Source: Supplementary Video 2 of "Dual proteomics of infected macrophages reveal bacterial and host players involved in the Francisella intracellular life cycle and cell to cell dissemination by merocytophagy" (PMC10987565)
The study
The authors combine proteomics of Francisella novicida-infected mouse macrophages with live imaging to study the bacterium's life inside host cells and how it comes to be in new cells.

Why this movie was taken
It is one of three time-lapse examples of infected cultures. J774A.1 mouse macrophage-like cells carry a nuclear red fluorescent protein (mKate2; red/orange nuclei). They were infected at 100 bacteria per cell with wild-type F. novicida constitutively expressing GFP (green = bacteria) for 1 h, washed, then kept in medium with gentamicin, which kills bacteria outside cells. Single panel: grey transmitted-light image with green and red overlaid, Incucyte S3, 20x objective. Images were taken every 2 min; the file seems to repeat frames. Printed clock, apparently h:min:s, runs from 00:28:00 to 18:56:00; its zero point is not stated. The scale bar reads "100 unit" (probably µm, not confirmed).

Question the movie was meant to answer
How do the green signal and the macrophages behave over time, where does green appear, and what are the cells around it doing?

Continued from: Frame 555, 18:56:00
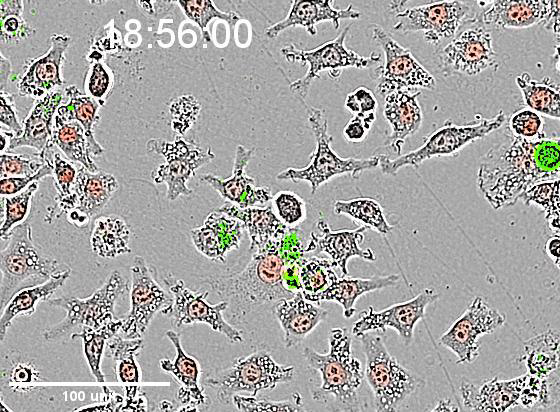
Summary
Macrophages that take up *F. novicida* can become protected sites for bacterial growth, then pass their load to neighbours as they fail. At 00:28 only faint GFP specks were visible. One migrating host brightened by 02:48, settled as a ball by about 04:20 and became packed with GFP by 07:28, best explained by intracellular replication. It then stayed compact until 16:58, about twelve and a half hours, while neighbours gripped and released it; once held, it moved little. One macrophage attached since about 06:00 acquired bacteria or host fragments around 11:15–12:40. Its separate GFP patch stayed near 60–65 µm² until 15:36, then doubled by 16:30, probably through replication. From 16:58 the host lost containment, and by 17:56 its load lay in or on three attached macrophages, where it then shrank. The first recipient broke down at 17:38–17:50, and its GFP reached a neighbour by 18:24. A second host, at the left, leaked at 17:46. Meanwhile most macrophages stayed GFP-negative, crawling and dividing.

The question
Partly. GFP grows within a few macrophages, and new GFP appears mainly in cells touching a failing, bacteria-filled host, rather than at random. The surrounding macrophages press against it, pull away, return and divide; most contacts produce no detectable transfer. The clearest transfer runs from 12:04 to 14:16, when GFP persists in a recipient separated from the host; the sharing-out at 17:04–17:56 shows a second route, during host collapse. Both fit uptake of host material by neighbours. The movie cannot resolve membranes, so trogocytosis, efferocytosis, uptake of released bacteria and adhering debris remain hard to separate, and the host often lay over its neighbours, mimicking uptake.

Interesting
First, a heavily infected host stayed a compact ball for about twelve and a half hours, then leaked without the sudden cloud seen in the study's pyroptosis example, where a similar ball burst between two frames after hours of rounding. Lytic death may be delayed, prolonging shelter from gentamicin. I am confident of the duration, not of membrane integrity; a membrane-impermeant DNA dye, with gasdermin D or AIM2 knockouts, would test this.

Second, contact was not enough. The first recipient held the host for over five hours before showing GFP. The macrophage above held it for hours and divided by 16:14 without detectable GFP, yet both its daughters acquired GFP when the host collapsed. Host condition may therefore control transfer. Confidence is moderate, from one cluster. Annexin V imaging, phosphatidylserine masking and actin inhibition could test it, with both membranes labelled.

Third, recipients fared differently: GFP doubled in the first, which died about five and a half hours after acquiring it, while GFP fell by half or more within an hour in the later three. Bacteria taken from an intact host may arrive viable, and those from a leaking host already damaged by gentamicin; or they may reach different compartments, since in other work transferred *Francisella* needs type VI secretion to escape its new vacuole [PMC6499538]. Confidence is low, given few cells and short follow-up. Viability reporters, LAMP-1 or galectin markers and type VI secretion mutants would help.

